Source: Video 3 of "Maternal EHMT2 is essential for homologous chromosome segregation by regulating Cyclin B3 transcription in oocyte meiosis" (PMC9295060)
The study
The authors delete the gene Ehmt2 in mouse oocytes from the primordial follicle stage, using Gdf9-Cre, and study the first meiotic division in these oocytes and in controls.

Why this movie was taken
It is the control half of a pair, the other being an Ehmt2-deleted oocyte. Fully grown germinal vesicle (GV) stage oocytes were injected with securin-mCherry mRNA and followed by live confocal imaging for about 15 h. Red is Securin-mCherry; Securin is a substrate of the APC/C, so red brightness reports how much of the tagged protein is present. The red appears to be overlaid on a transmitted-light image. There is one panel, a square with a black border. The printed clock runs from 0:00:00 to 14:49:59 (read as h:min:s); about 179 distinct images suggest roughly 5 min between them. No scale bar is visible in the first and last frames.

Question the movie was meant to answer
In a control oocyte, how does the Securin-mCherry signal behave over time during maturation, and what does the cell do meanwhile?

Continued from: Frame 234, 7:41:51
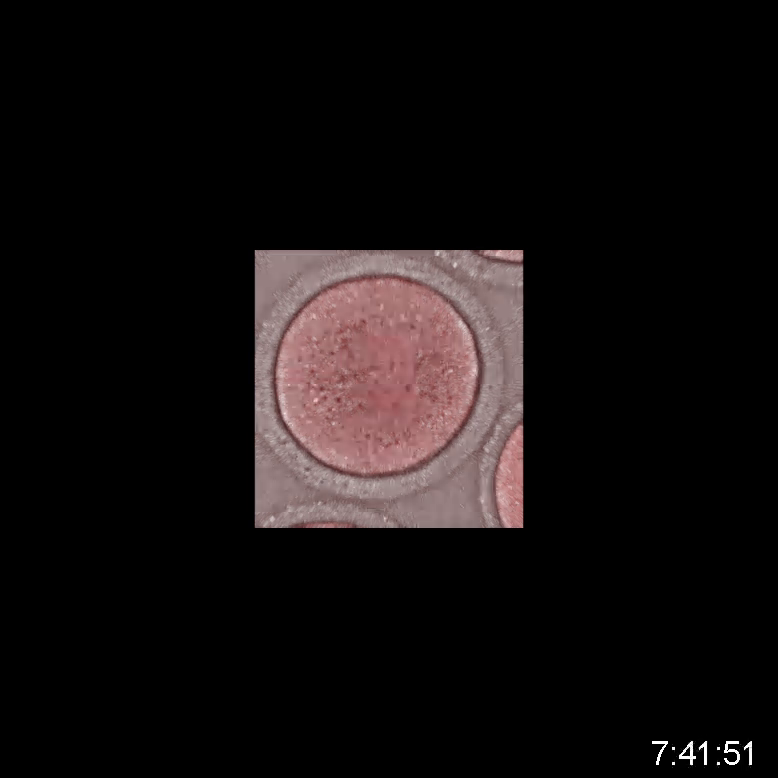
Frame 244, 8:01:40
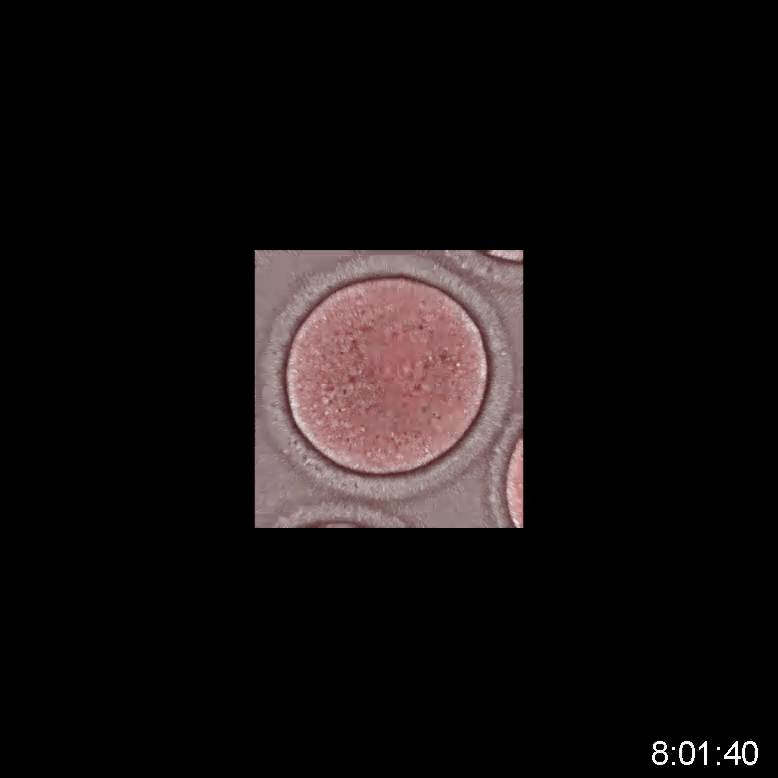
The oocyte is still holding before anaphase I, with Securin-mCherry on its plateau. The cytoplasm shows no sustained rise or fall over these 20 minutes, so synthesis and destruction probably remain near balance. APC/C has not begun visible net securin destruction, and separase should still be restrained.

The richer central signal persists and is about as strong as it has been, around an eighth above the surrounding cytoplasm in the sharp image at 7:56. Its edges are gradual, as out-of-focus fluorescence would make them, but it is clearly longer than wide, which fits a spindle region better than the optical thickness of a round cell. Several dark granules now lie within or across it, so exclusion of organelles looks less complete in this plane; some may sit above or below the spindle after the change of focus. No chromosomes are visible, and the patch has not moved toward the cortex.

The oocyte and its neighbours shift together, so this is not cell motility. The cortex stays smooth and nearly round, with no bulge, furrow or polar body.

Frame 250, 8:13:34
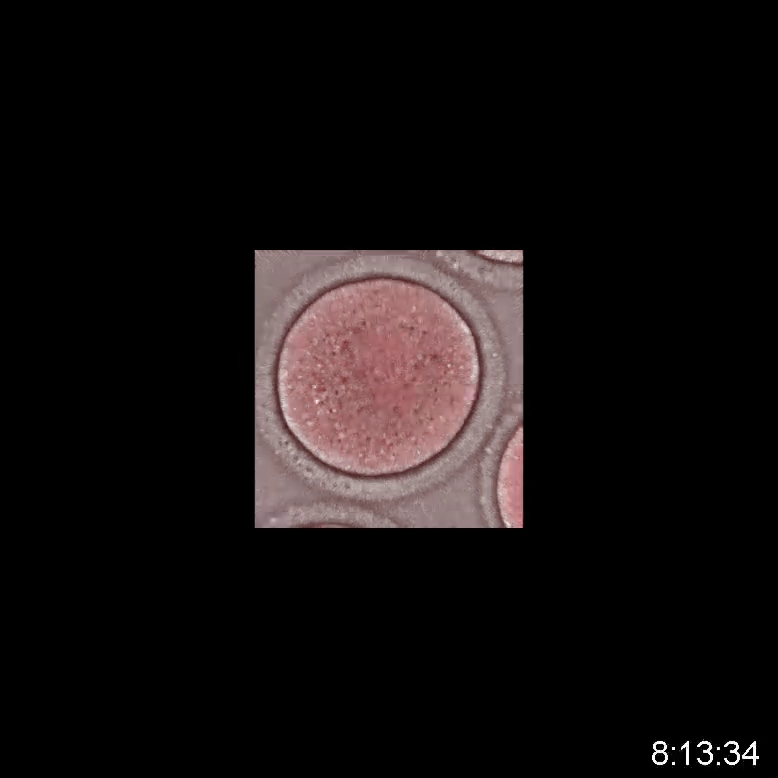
The oocyte is still holding before anaphase I, with Securin-mCherry on its plateau. The cytoplasm shows no net loss over these 12 minutes and the neighbour on the same side stays tinted, so APC/C has not tipped the balance toward securin destruction. Separase should therefore remain restrained, probably while kinetochore attachments are completed or the spindle checkpoint is still being satisfied.

The main groups of coarse granules keep their places on either side of the cell's middle, even after the whole field shifts at about 8:11, so organelles are not streaming strongly through this plane. The elongated richer signal between them moves with the cell in that shift, as a real cytoplasmic region should and a fixed imaging flaw would not. It is probably still the spindle region, near the centre and with no sign of migration toward the cortex. The cortex stays smooth and nearly round, with no bulge, furrow or polar body.

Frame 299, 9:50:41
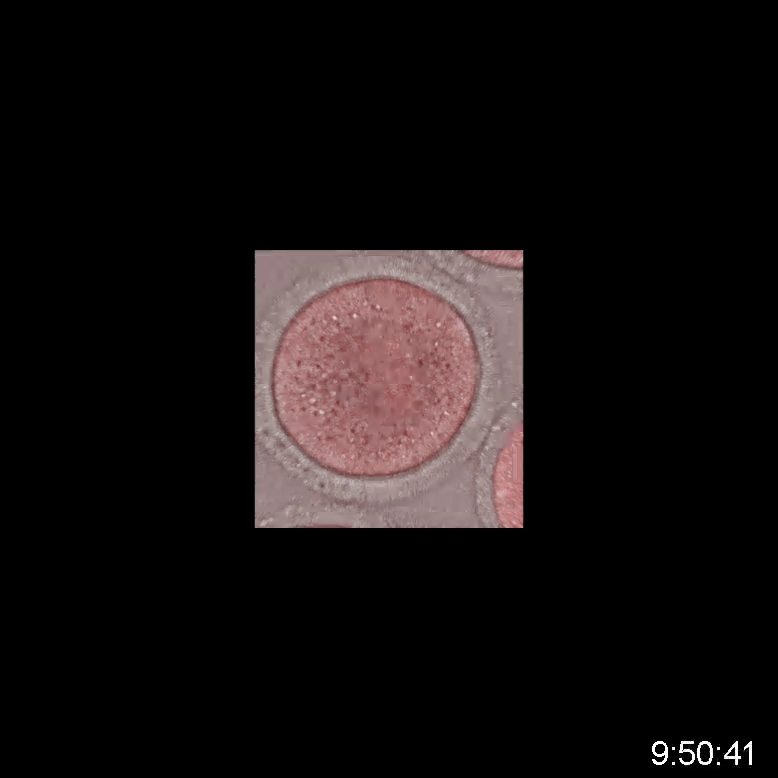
The oocyte is still before anaphase I after nearly ten hours, with Securin-mCherry on its plateau. The cytoplasm stays clearly tinted through about 9:23, then looks slightly duller from 9:31. The neighbouring oocyte beside it dips by a similar small fraction at the same moment, so this is more likely a focus or imaging change than APC/C starting to destroy securin faster than it is translated. Enough reporter remains that separase inhibition has probably not been lifted.

Coarse granules still flank a less granular middle, including in the sharper images at 9:07 and 9:31, and the elongated, reporter-rich patch remains there. This continues to support organelles gathering around a central spindle. The patch lies only slightly off the cell's centre and has not moved toward the cortex; no chromosomes are visible. The cell edge thins and loses its bright rim by about 9:03, as do the neighbours' edges, pointing to focus rather than cortical change. There is no bulge, furrow or polar body.

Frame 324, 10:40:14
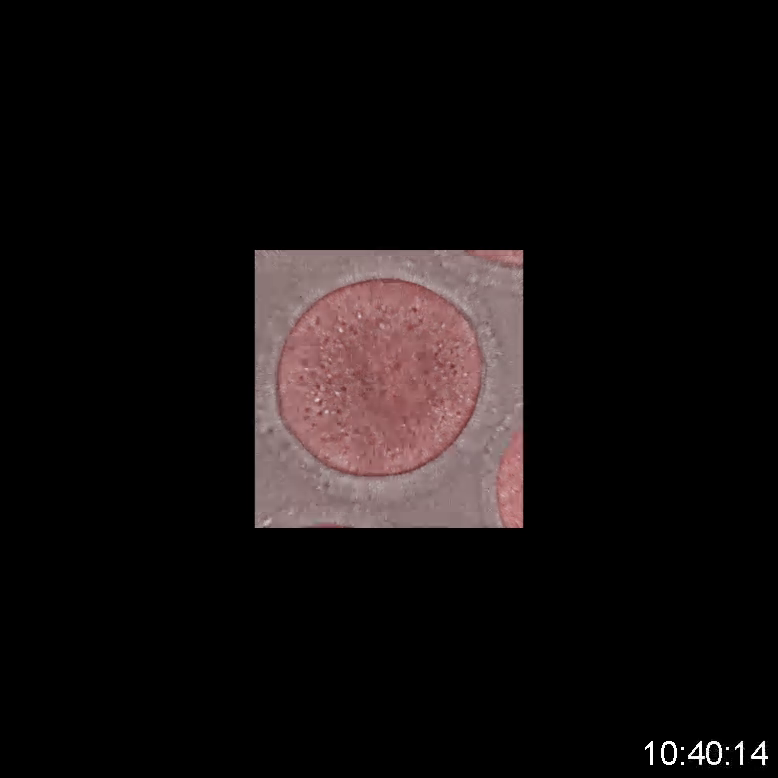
The oocyte is still holding before anaphase I, with Securin-mCherry on its plateau. The cytoplasm remains as strongly tinted as at 9:51, including in the sharper images at 9:55 and 10:18, and the neighbours stay tinted too. Synthesis still balances destruction, and separase should remain restrained.

The outline keeps flatter stretches on opposite sides without becoming measurably less circular overall. Softening of the cortex, known in maturing mouse oocytes, could cause them, but the thinner edge and fainter zona suggest that focus has shifted too. Coarse granules keep their places on either side of the middle, so there is no strong streaming. The reporter-rich patch between them is becoming fainter and narrower. The spindle may be leaving this plane, or the change of focus may be blurring it; the movie cannot separate these. No chromosomes are visible, and there is no bulge, furrow or polar body.

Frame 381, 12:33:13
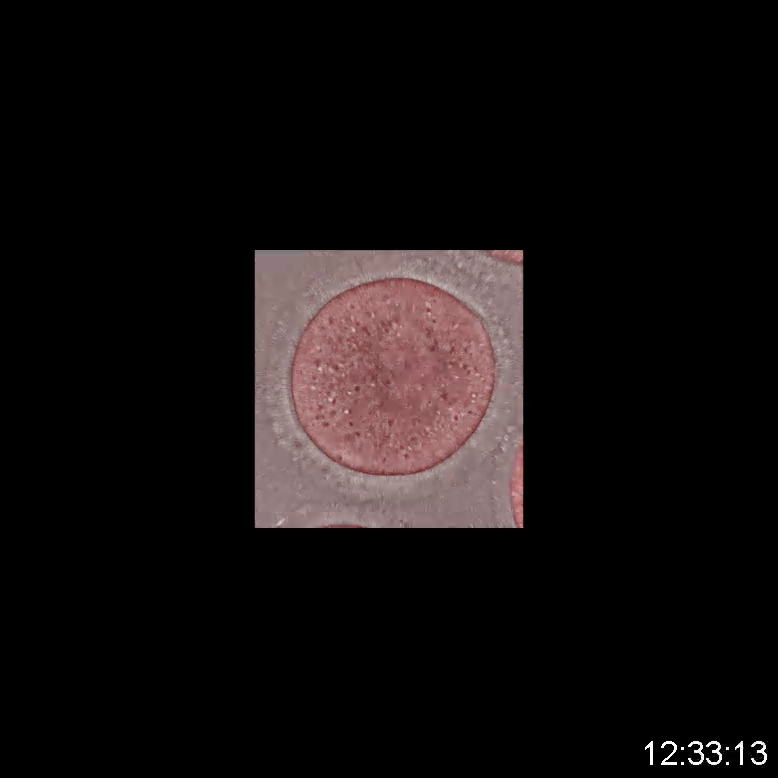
The oocyte is still before anaphase I at 12.5 hours, with Securin-mCherry near its plateau or just past it. The cytoplasm stays strongly tinted through 11:54, then looks slightly duller at 12:17 and 12:33. The loss is only a few per cent, and the visible part of the neighbour beside it dims at the same steps, so shared imaging change is as likely as APC/C beginning to outpace translation. Most of the reporter remains, so separase is probably still inhibited.

Mouse oocytes often extrude the polar body 8–12 hours after release. Since no germinal vesicle has been visible since filming began, this oocyte is probably late. Extra Securin can itself delay anaphase, so the lateness does not show a checkpoint arrest.

Coarse dark granules become more evenly scattered from about 11:30, with several near the centre, and the reporter-rich central patch has almost faded. The spindle may have left this plane or moved off-centre, but no chromosomes are visible to show it. One flat stretch of cortex rounds up by then, while another persists, which fits a change of focus or orientation better than progressive cortical softening. There is no bulge, furrow or polar body.

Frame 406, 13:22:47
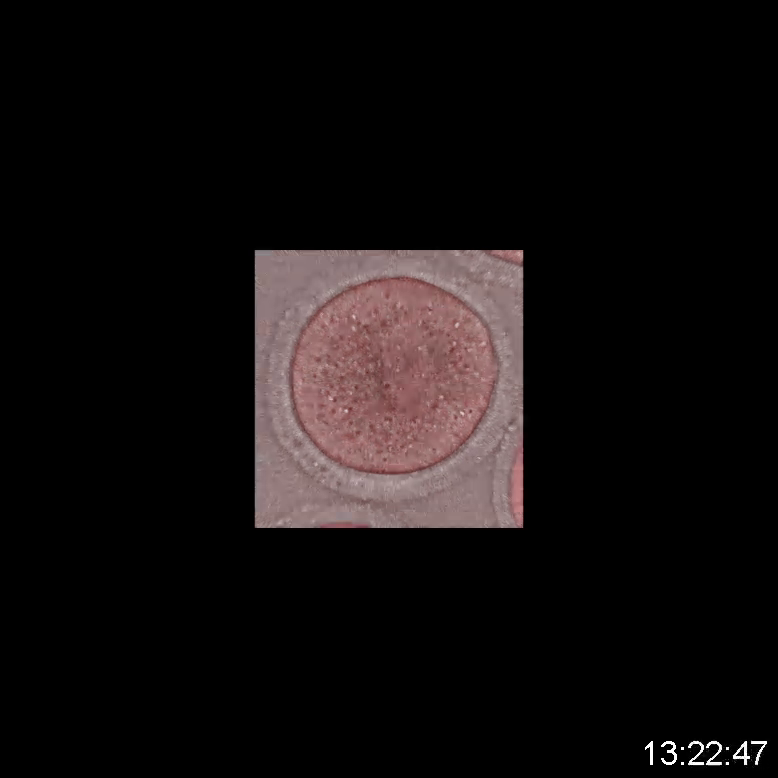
The oocyte is now activating APC/C strongly enough for Securin-mCherry to be destroyed faster than it is made. The cytoplasm holds near its plateau, with at most a slight decline, through about 12:57, then drops in clear steps at 13:05 and again by 13:23, when the tint above the medium is down by about a fifth. The sharp image at 13:05 is already duller than the equally sharp one at 12:41. The oocyte beside it also pales a little from 13:05, while the one below does not, so the loss is not a general dimming or bleaching of the field; more than one oocyte may be entering destruction. A focus shift may contribute, since the zona's outer edge also becomes clearer.

Much reporter remains, so separase is probably still largely inhibited. In other mouse oocytes, securin and cyclin B1 loss begins more than two hours before separase becomes active, ahead of full chromosome alignment (PMC8280194), so the start of this fall need not mean that the checkpoint is fully satisfied.

From about 13:05 the cortex forms a slight corner beside a flat stretch, possibly an early shape change before anaphase, but focus could produce it. No spindle, bulge, furrow or polar body is visible.

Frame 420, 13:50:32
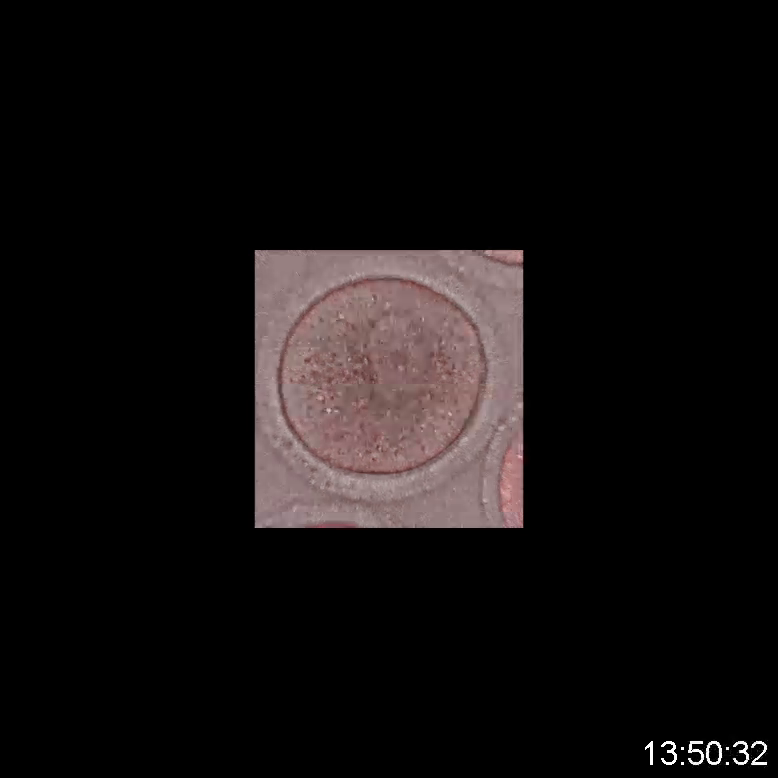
The oocyte is now destroying Securin-mCherry well ahead of its synthesis, which is the behaviour expected once APC/C is strongly active. The signal above the medium falls to about half its plateau by 13:31 and to about a third by 13:51. The neighbour beside it is fading too but keeps most of its signal, and the one below shows no fall. Such unequal changes cannot come from bleaching or general dimming, so the loss is specific to each cell. The uneven patches and stronger rim at 13:51 are probably compression lagging behind the fall, not local pools of securin.

The steep part of the fall takes tens of minutes after hours of plateau, as expected if the checkpoint has now been satisfied and metaphase destruction has begun, although the checkpoint itself is not reported here. Endogenous securin and cyclin B are probably falling too, bringing separase close to release, but homologue separation cannot be seen without labelled chromosomes.

The slight cortical corner persists without growing into a bulge, and there is no furrow or polar body. Securin loss therefore precedes any visible division.

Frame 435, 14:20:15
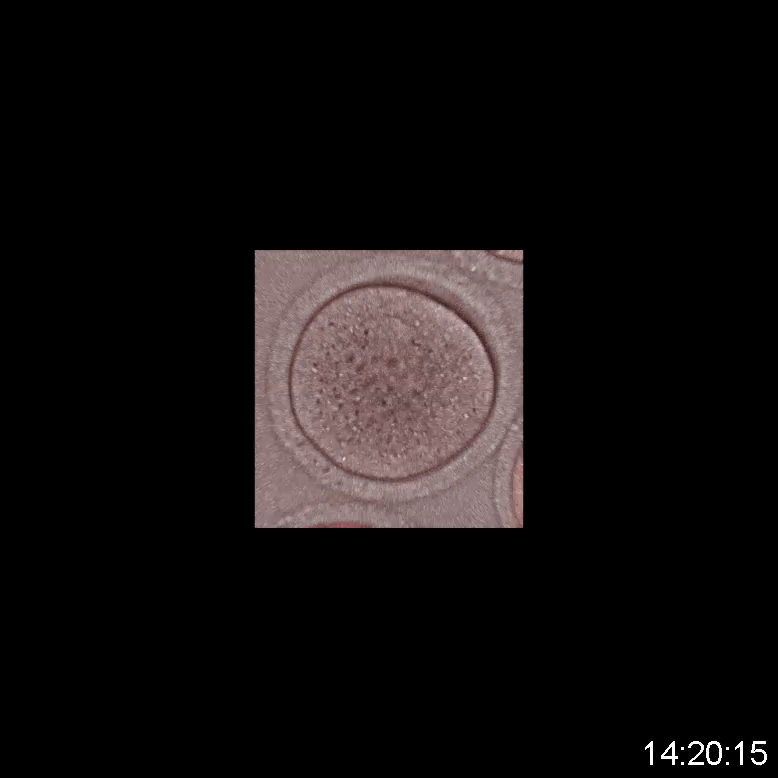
The oocyte has now lost most of its visible Securin-mCherry, and its cortex is changing shape, as expected once sustained APC/C activity releases separase. About a quarter of the plateau signal remains at 14:00 and less than a fifth by 14:20, when the cytoplasm nearly matches the medium's tint; part of the remaining central darkness is granules rather than reporter. The uneven patches and bright rim at 13:51 are gone, confirming they were not local securin pools. The neighbour below stays bright, while the one beside the oocyte has paled further, to under half its earlier signal. It seems to be following with a lag of about half an hour, though only a sliver of it is visible.

Between 14:18 and 14:20 the cortex on the side of the earlier corner flattens, and a dark crescent opens between it and the zona, with few coarse granules beneath. Falling Cdk1 activity, which in other mouse oocytes triggers anaphase and an F-actin-driven push of the spindle into the cortex (PMC6168559), could cause this, making it probably the start of polar body extrusion. A tilt or focus change could contribute, since the change arrives in one step. No furrow or polar body is visible, and homologue separation remains inferred.

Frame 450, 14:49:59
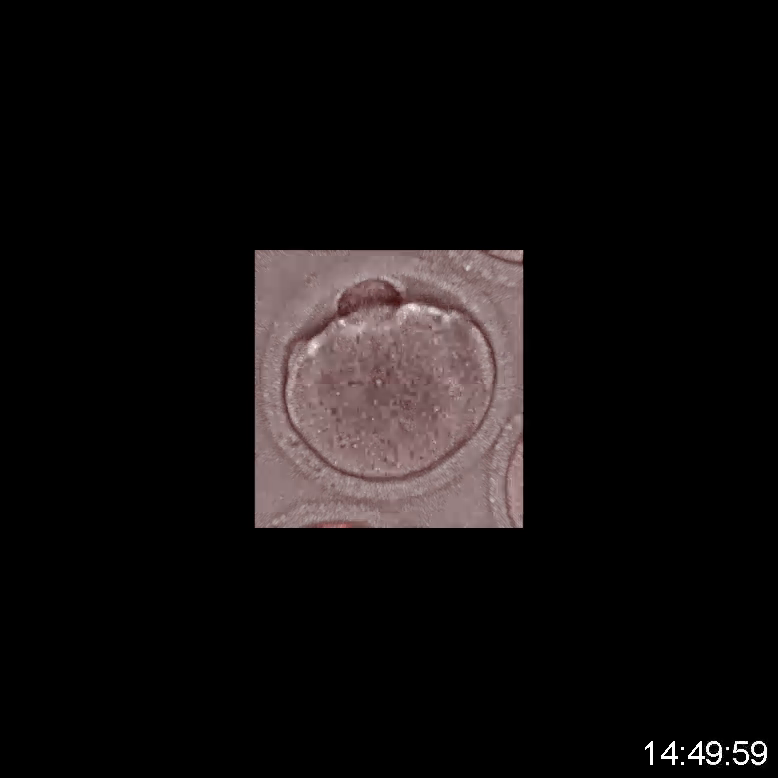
The oocyte is now extruding its first polar body, so cortical division follows securin destruction. A small peak rises from the cortex at 14:30, becomes a dome by 14:40 and is a rounded body, about a third as wide as the oocyte and with a narrowed base, by 14:50. This comes about half an hour after the main Securin-mCherry loss ended. APC/C-Cdc20 has probably freed separase and lowered Cdk1 activity, letting homologues separate and an actomyosin ring pinch one set into a small cell.

The body emerges near one end of the long axis of the central, reporter-rich patch seen hours earlier, as expected if that patch marked the spindle and the spindle moved along its own axis. A faint streaked, granule-poor zone beneath the peak at 14:30–14:36 could be the anaphase spindle, but no chromosomes are visible and compression blurs it. The cortex on both sides of the bulge flattens and sinks inward, as strong contraction there would cause; this supports real remodelling at 14:20 rather than tilt.

The cytoplasm shows no reporter recovery. The polar body's darker tint could be density or shading rather than retained securin. The neighbour beside the oocyte is now almost as pale as this one while the one below stays tinted, so it has probably lost its securin too, a little later. Completed abscission and metaphase II arrest are not shown.

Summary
The oocyte makes Securin-mCherry from injected mRNA, so its level reflects translation minus destruction. Securin inhibits separase, the protease that cuts the cohesin holding homologues together. APC/C sends securin and cyclin B for degradation, beginning in late prometaphase in other mouse oocytes (PMC8280194) and completing once the spindle checkpoint is satisfied, allowing anaphase I and an unequal division.

Here the reporter was barely detectable at first, began to show at about 0:31, rose fastest over the first two to three hours, and levelled off by about 7–8 h. It stayed near a plateau, with at most a slight late decline, through 12:57. Net loss became clear at 13:05; about half was gone by 13:31 and roughly three-quarters by 14:00. The cortex flattened by 14:20, peaked at 14:30, domed by 14:40, and by 14:50 carried a polar body with a narrowed base. Most destruction therefore took about an hour after hours of stability, and division followed. No germinal vesicle was ever visible, so breakdown probably preceded filming. From about 3 to 10 h an elongated, granule-poor central region slightly rich in reporter probably marked the spindle; its migration and homologue separation were not directly visible.

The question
In this control oocyte, Securin-mCherry accumulates, plateaus, then falls rapidly to near the tint of the medium before the first polar body emerges. The movie answers this clearly for order and approximate timing. The frames at 0:51, 6:50 and 10:40 show accumulation and plateau; 13:05–14:00 show the loss; and 14:30–14:50 show extrusion. Bleaching is unlikely, because the oocyte below keeps its signal and the Ehmt2-deleted oocyte of the paired movie keeps accumulating reporter through the same 15 h without a polar body. It answers only partly for mechanism and rate: compression and focus shifts alter the tint, and APC/C and separase activity are inferred. The movie ends before abscission or any reporter recovery, and one oocyte cannot define the control range.

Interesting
First, the probable spindle region shows up without a spindle label. It is about two-fifths of the cell's diameter long, flanked by coarse granules, about a tenth richer in Securin-mCherry, and its long axis points roughly to where the polar body later emerges. Exclusion of organelles from the spindle could leave more volume for soluble Securin. I am fairly sure of the region, less of its identity; tubulin and chromosome labels with an inert mCherry control would test it.

Second, the oocytes do not lose securin together. The neighbour alongside begins to pale at about the same time but lags by roughly half an hour, while the one below shows no loss. Each may meet its own conditions for APC/C activation. Confidence is moderate because only slivers are visible; measuring many whole oocytes, timed from germinal vesicle breakdown, would test it.

Third, clear securin loss begins only at about 13 hours. With breakdown probably before filming, this oocyte looks genuinely late; in the same study's control movie of a separase sensor, most oocytes separate chromosomes at about 8–11 h on that movie's clock. Imaging stress or excess exogenous securin delaying anaphase could explain it. The cause is a guess; mRNA titration, uninjected controls and Mps1 inhibition would separate reporter dose from checkpoint delay.

